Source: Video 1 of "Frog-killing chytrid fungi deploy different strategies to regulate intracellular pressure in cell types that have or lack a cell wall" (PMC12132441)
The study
The authors ask how Bd handles intracellular pressure in its two cell types, the zoospore, which has no cell wall, and the sporangium, which has one. They use live imaging, changes in external osmolarity and inhibitors.

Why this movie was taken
It belongs to the hyperosmotic shock experiments on sporangia (strain JEL423, grown about 48 h in 1% tryptone). Rows, top to bottom: fresh medium only (control), medium with 300 mM sorbitol, medium with 500 mM sorbitol. Columns, left to right: cell wall (calcofluor white, magenta), membrane (FM4-64, cyan), merge. Spinning disk confocal, 40x air objective, one cross-section through the cells. Frames are 10 s apart; the printed clock (min:s) runs from 00:00 to 08:00. By the methods, the medium is replaced after about one minute of imaging; a label under the clock names the treatment. Scale bar 20 µm.

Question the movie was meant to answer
Do the cell wall and the plasma membrane of sporangia change after the medium is replaced, and does the response differ between the three conditions?

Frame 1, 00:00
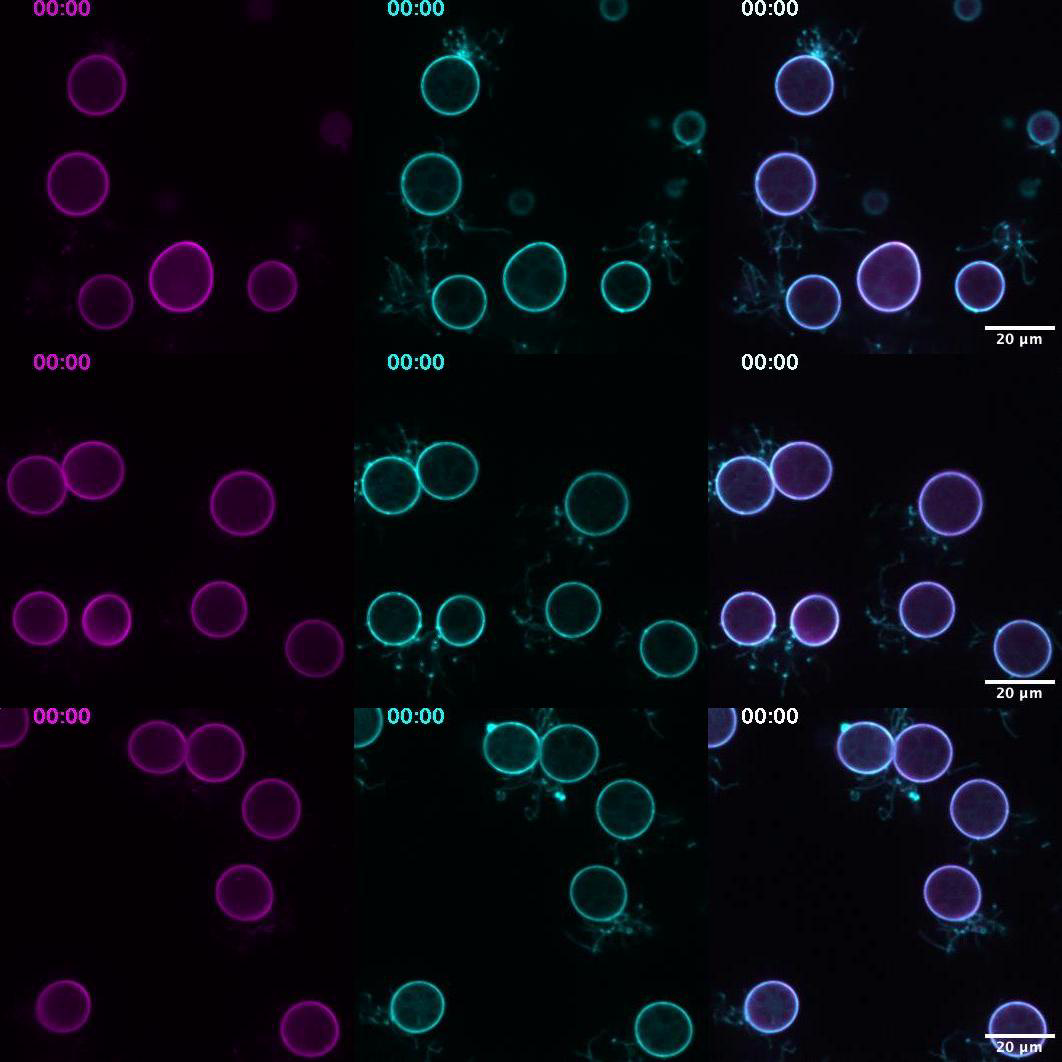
These Bd sporangia are walled, growing cells, each a sphere about 14 to 20 µm across that would normally go on to divide its cytoplasm into zoospores. Calcofluor white binds chitin and related polysaccharides in the wall, and FM4-64 inserts into the plasma membrane just inside it. In other walled cells, a cytoplasm richer in solutes than the medium draws water in, and the membrane pushes against the wall until wall tension balances this turgor pressure. Sorbitol outside should pull water out, testing whether sporangia hold turgor: a stretched wall should recoil as pressure falls, and with enough water loss the membrane may peel away from it (plasmolysis).

No treatment has begun, and the sporangia in all three rows look alike. Their outlines are smooth and mostly round, and the membrane ring lies directly on the wall ring, as expected of cells pressed against their walls. Shape alone does not prove turgor, since a stiff wall could stay round without it. FM4-64 also marks the branching rhizoids, which calcofluor barely shows, so their walls are probably thinner or less accessible. No membrane partitions cross the interiors, so these sporangia have probably not begun cleaving into zoospores.

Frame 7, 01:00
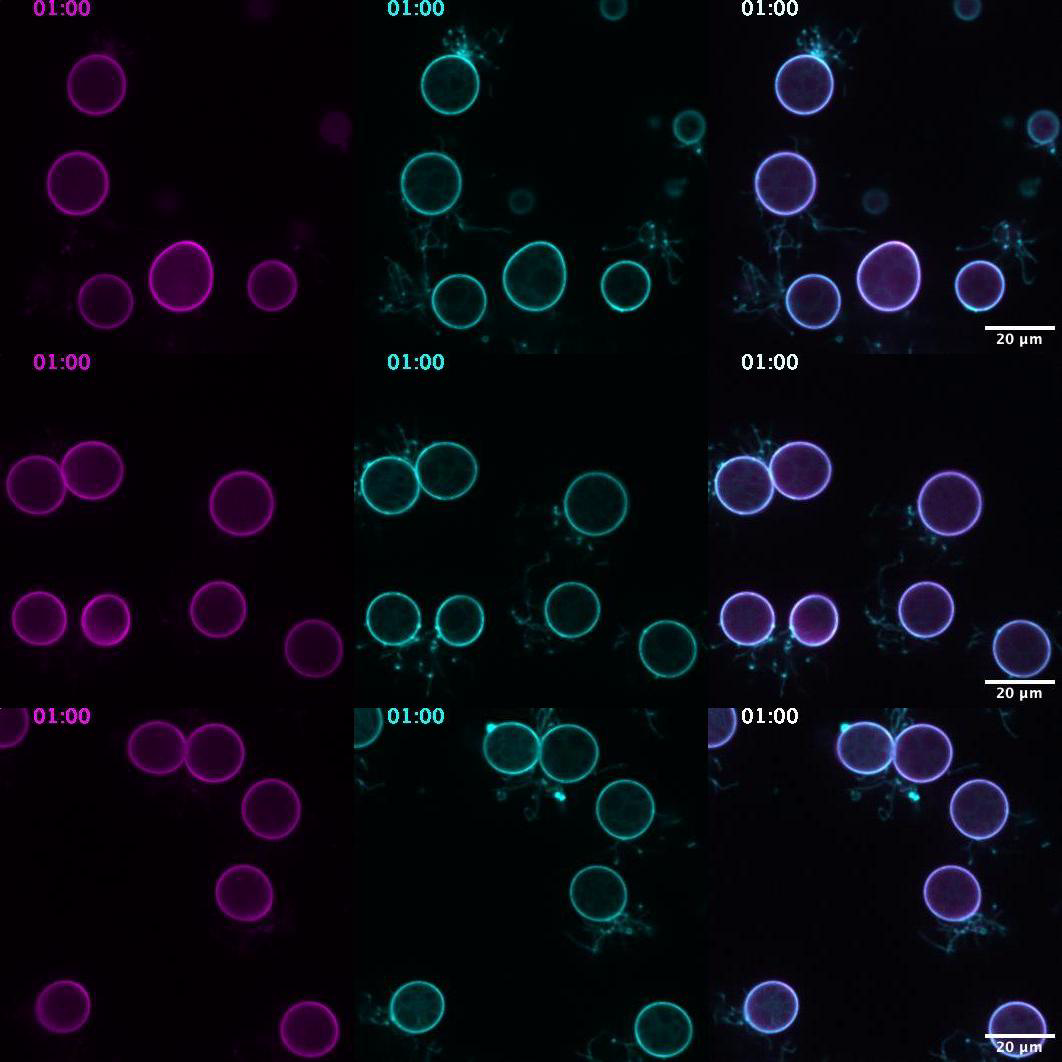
The sporangia hold a steady volume through this first minute, and no treatment label has appeared yet, so this is the baseline. In all three rows each cell keeps its diameter and outline, and the FM4-64 membrane ring stays on the calcofluor-stained wall all the way round. If the cells are turgid, this is the expected balance: wall tension offsets the osmotic pull on water, so almost no net water crosses the membrane. A steady size alone cannot show how high that pressure is, or whether there is any.

Bd sporangia grow over hours to days, so a minute of growth would be too small to see here. The cells also tolerate the dyes and repeated imaging without shrinking or pulling their membranes inward. Any quick loss of size or membrane separation after the medium change, if absent from the control, can therefore be put down to sorbitol.

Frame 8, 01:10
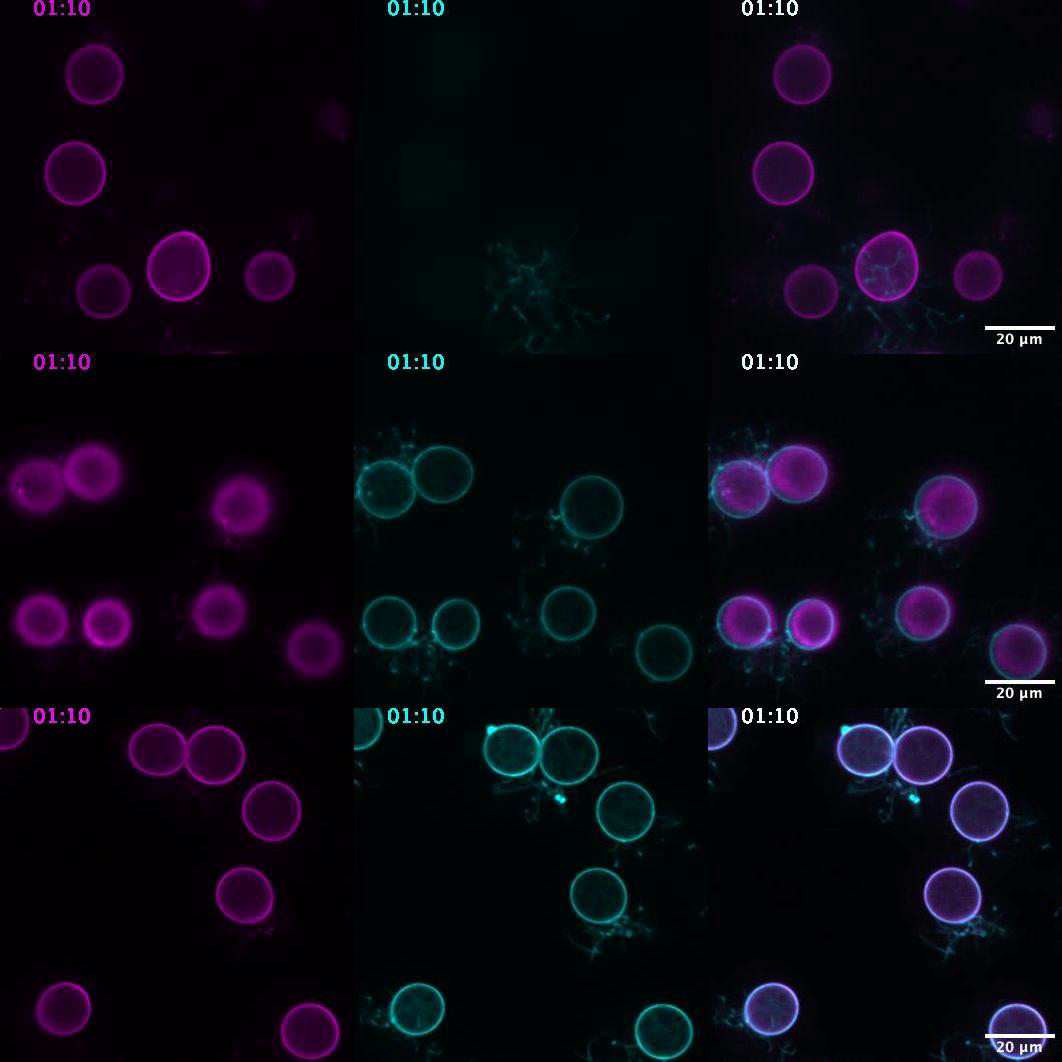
The sporangia show no response to treatment yet. Their medium is probably being exchanged in the control and 300 mM rows, but no treatment label has appeared. The 300 mM cells' FM4-64 membrane rings stay within about 3% of their previous diameters and smooth, so there is no clear water loss so far.

The control membrane rings have not dissolved, and wall material has not moved into the 300 mM cells: focus slipped, by different amounts in the two channels, probably because pipetting disturbed the dish between exposures. The calcofluor-stained control walls look up to 7% narrower for the same reason, probably because the section now cuts the spheres off their equator, so this is not shrinkage. Wall and membrane cannot be compared in those rows here, and the weaker FM4-64 could reflect focus or dye dilution. The shifted plane does reveal a branched rhizoid network beneath or above the largest control sporangium, probably spread over the dish surface.

The 500 mM cells remain at baseline, with membrane still against wall, so sorbitol probably has not reached them.

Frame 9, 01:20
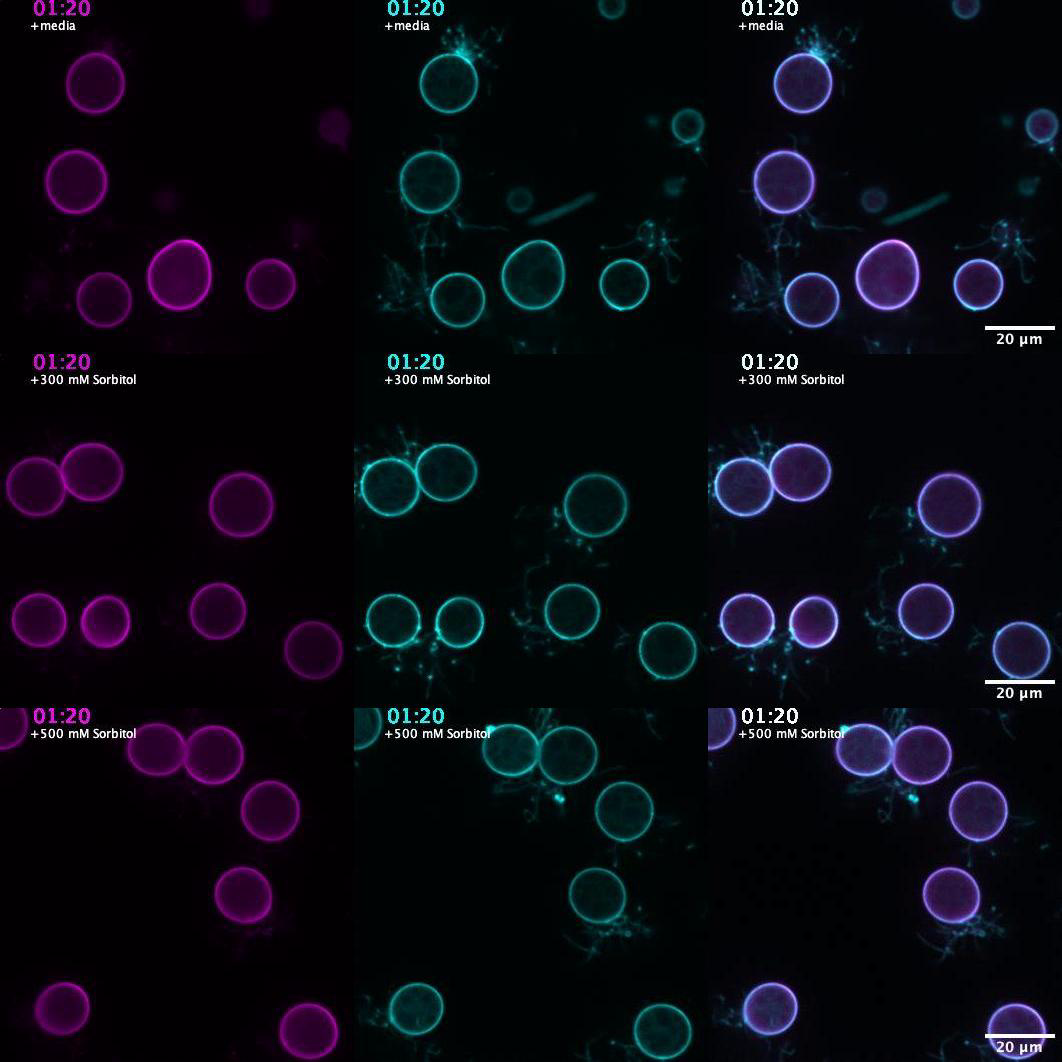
Sorbitol is now labelled as present in the two lower rows, but the sporangia have not measurably lost volume. The 300 mM cells keep their baseline diameters and round outlines, and in every row the FM4-64-marked membrane still lies against the calcofluor-stained wall, with no plasmolysis. The 500 mM cells are also close to their earlier size; slight flattening of a few outlines is too small to distinguish from a focus change. Either sorbitol has only just reached the cells and is still mixing, or too little water has left for the wall to recoil visibly. This frame cannot separate these possibilities.

The control cells regain sharp membrane rings at unchanged diameters, and wall and membrane match again in the 300 mM row, supporting a focus slip at 01:10 rather than membrane loss or major dye dilution. FM4-64 is somewhat dimmer in the 500 mM cells, probably from focus or dye dilution during exchange; it is not evidence of membrane loss.

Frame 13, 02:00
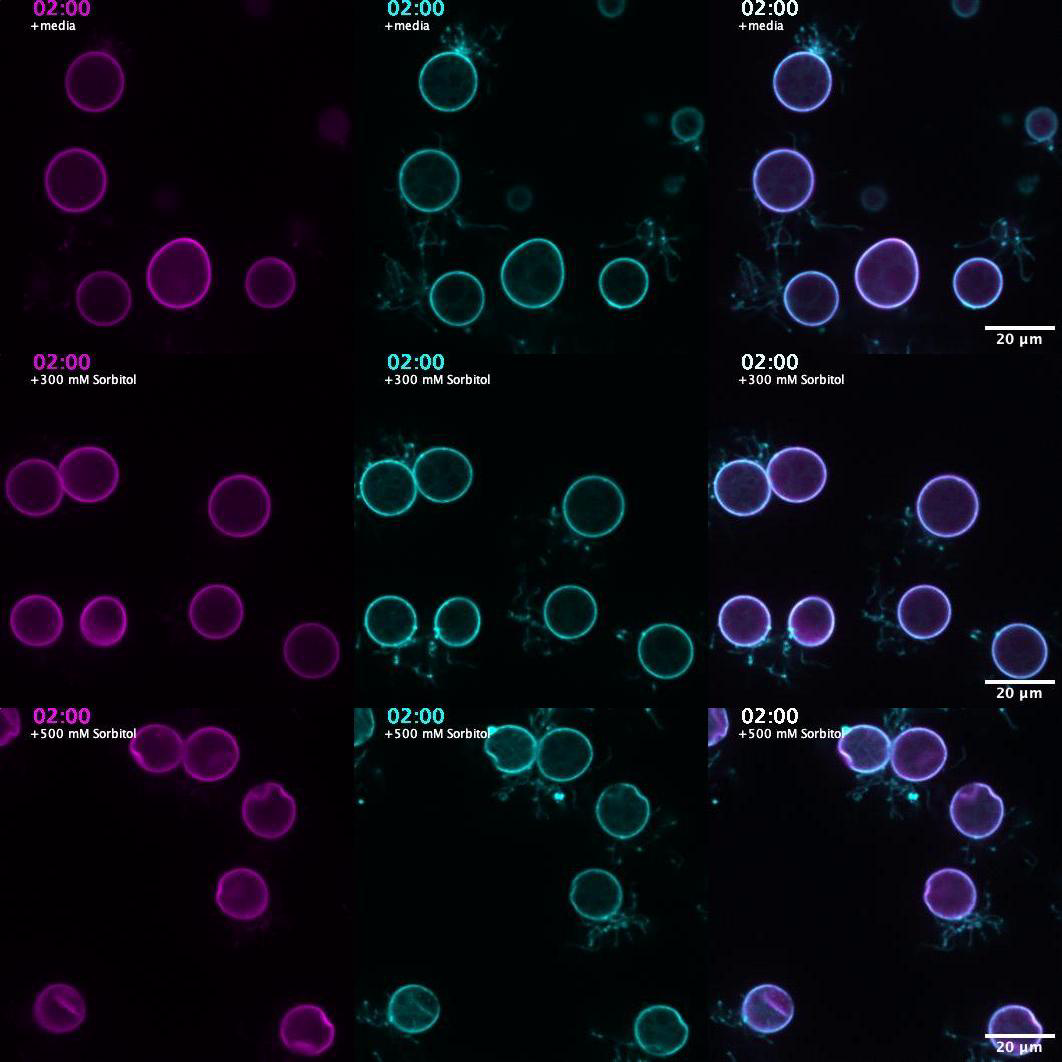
The 500 mM sporangia lose enough water that their walls first recoil and then buckle. Their diameters fall by nearly a tenth while the outlines stay mostly smooth. One cell shows a fold by 01:50, and by 02:00 most are dented. This sequence suggests that the wall had been stretched by turgor: shrinkage releases that tension, then further water loss pulls the slack wall inward until it fails abruptly, like a thin shell.

The dents appear in both calcofluor and FM4-64, so membrane and wall fold together with no visible plasmolysis. The membrane probably adheres firmly to a flexible wall. Brighter calcofluor at the dents probably reflects wall folded into the optical section, not new chitin, and the line across one cell is likely such a fold, not a septum.

The 300 mM cells shrink only a few percent in diameter and stay smooth, consistent with partial loss of wall tension. Controls keep their size, so medium exchange alone does not explain either response.

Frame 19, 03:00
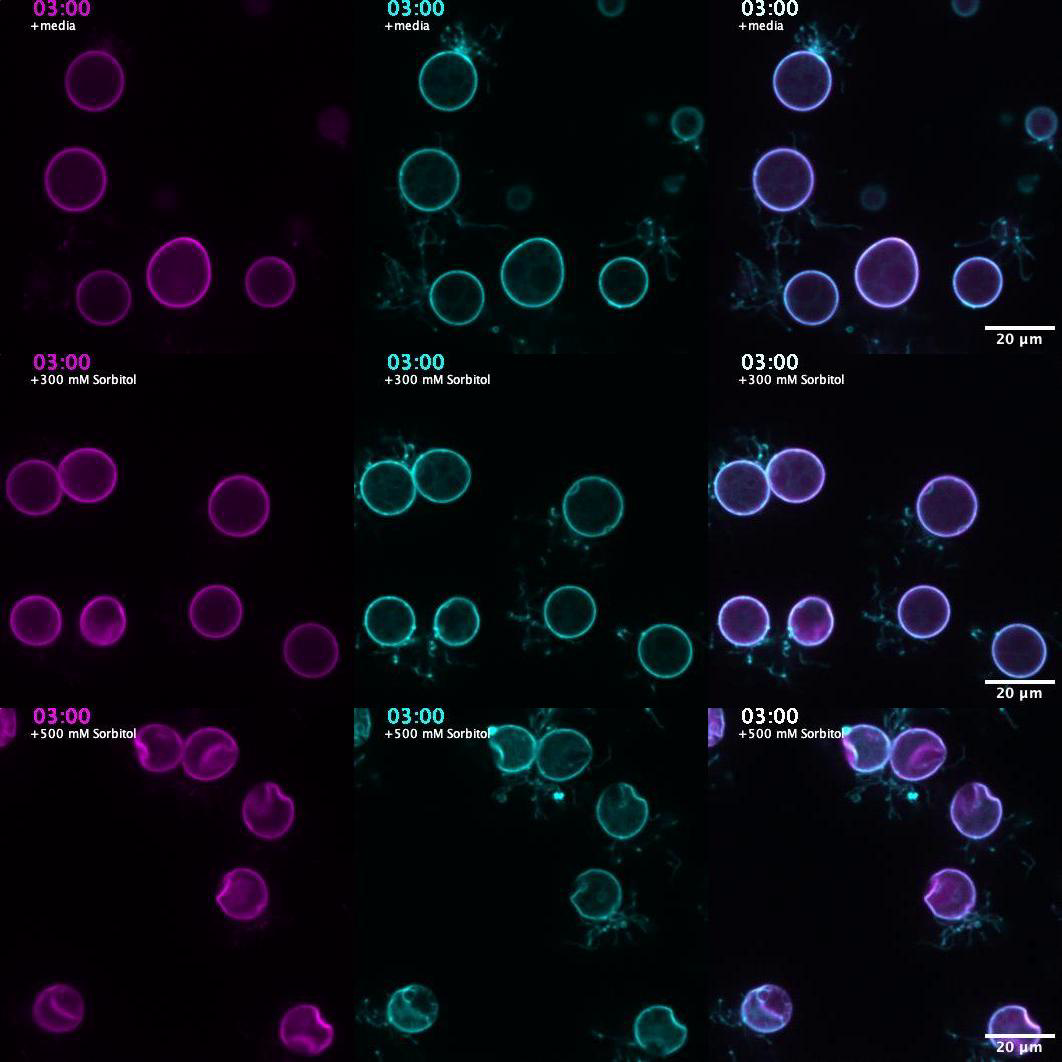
The 500 mM sporangia keep collapsing, but more slowly: their existing dents deepen mainly in the first 20 to 30 s, then change little. The second cell of the touching pair, nearly smooth at 02:00, has a broad fold across it from about 02:30. Water loss is probably slowing as concentrated cytoplasm approaches osmotic balance with the sorbitol, while bent wall resists further folding. FM4-64 broadly follows the calcofluor-stained folds, but in one cell it also curls into a rounded profile at one end of the fold from about 02:30, which calcofluor does not show. Membrane there has probably left the wall, or lines a vacuole.

The 300 mM sporangia shrink from about 5% to about 7% in diameter. From about 02:50 one shows FM4-64 bowing inward at two places, by 1.0 to 1.5 µm at 03:00, while its calcofluor wall stays round: probably the start of local plasmolysis, though vesicles just beneath the membrane could look similar. My earlier idea of firm adhesion therefore cannot hold everywhere. The smallest 300 mM cell, which shrinks most, flattens along its sides, and calcofluor brightens diffusely inside one part of it, so its wall is probably denting just outside the optical section.

Controls are unchanged, which continues to tie both responses to sorbitol.

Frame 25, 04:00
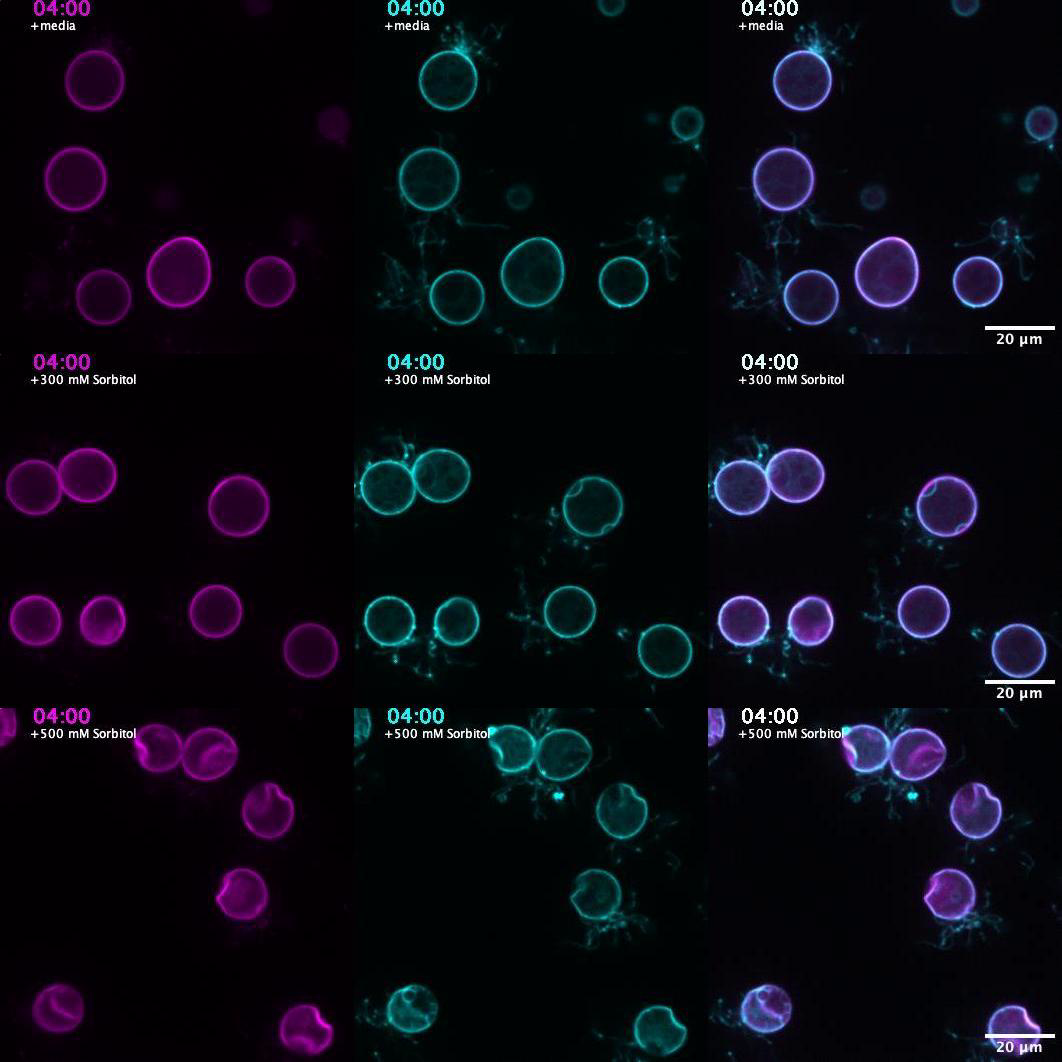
One 300 mM sporangium continues to pull its membrane away from the wall, which supports local plasmolysis. Its two shallow FM4-64 arcs deepen gradually into rounded pockets, from about 1.5 to 2.4 µm and 1.0 to 1.4 µm, at fixed sites, while the calcofluor wall outside them stays smooth and the cell keeps its diameter. FM4-64 on the wall line above each pocket fades, to little more than half its level elsewhere over the deeper one. This is expected if membrane has left the wall, and less expected of a vacuole growing beneath an attached membrane. The protoplast is probably still losing a little water, and sorbitol medium that passes through the wall probably fills the gaps.

The smallest 300 mM cell keeps its flattened sides and diffuse internal calcofluor, consistent with a shallow dent out of the section. The others stay round without clear pockets, so this dose probably sits near the point where wall recoil alone no longer accommodates the water loss.

The 500 mM cells hold nearly constant folded shapes, with no recovery of volume. The FM4-64 profile beside one cell's fold closes into a nearly complete circle, either a membrane pocket or a vacuole. In the second cell of the touching pair, a small bright FM4-64 spot grows at the edge near its neighbour from about 03:40 to 03:50. Controls remain unchanged.

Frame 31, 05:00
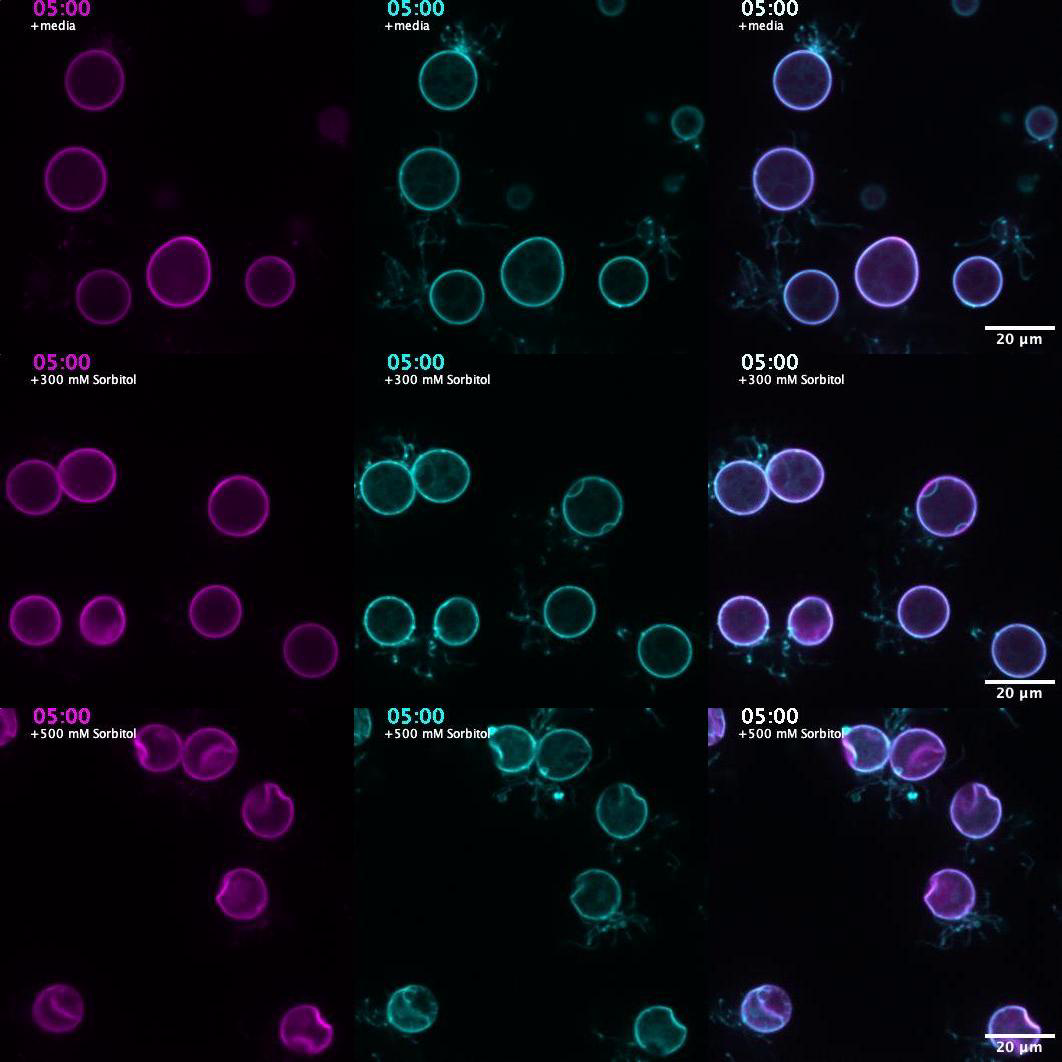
Net water flow is now probably close to zero in both sorbitol doses, since the sporangia hold their overall size. In the 300 mM cell with membrane pockets, both FM4-64 arcs stay at their fixed sites; the deeper one gains only about 0.2 µm, mostly in the first 20 s, and then holds at about 2.6 µm. Its calcofluor wall stays smooth and round, so the local peeling has neither spread nor resealed. Most other 300 mM cells keep their reduced size without clear pockets, and the smallest keeps its probable out-of-section dent.

The 500 mM sporangia hold their folds, and none swells back. Membrane is still being rearranged locally: in the second cell of the touching pair the FM4-64 spot near its neighbour grows into a cap of membrane, although calcofluor there is unchanged, while the rounded profile beside the other cell's fold becomes less complete.

The cells so far show no visible volume recovery, and sorbitol has probably not entered fast enough to cancel the gradient. In budding yeast under salt shock, glycerol production becomes the main contribution to adaptation only after about 15 min [PMC3677637], so these few minutes cannot rule out slower adaptation in Bd.

Control sporangia remain unchanged.

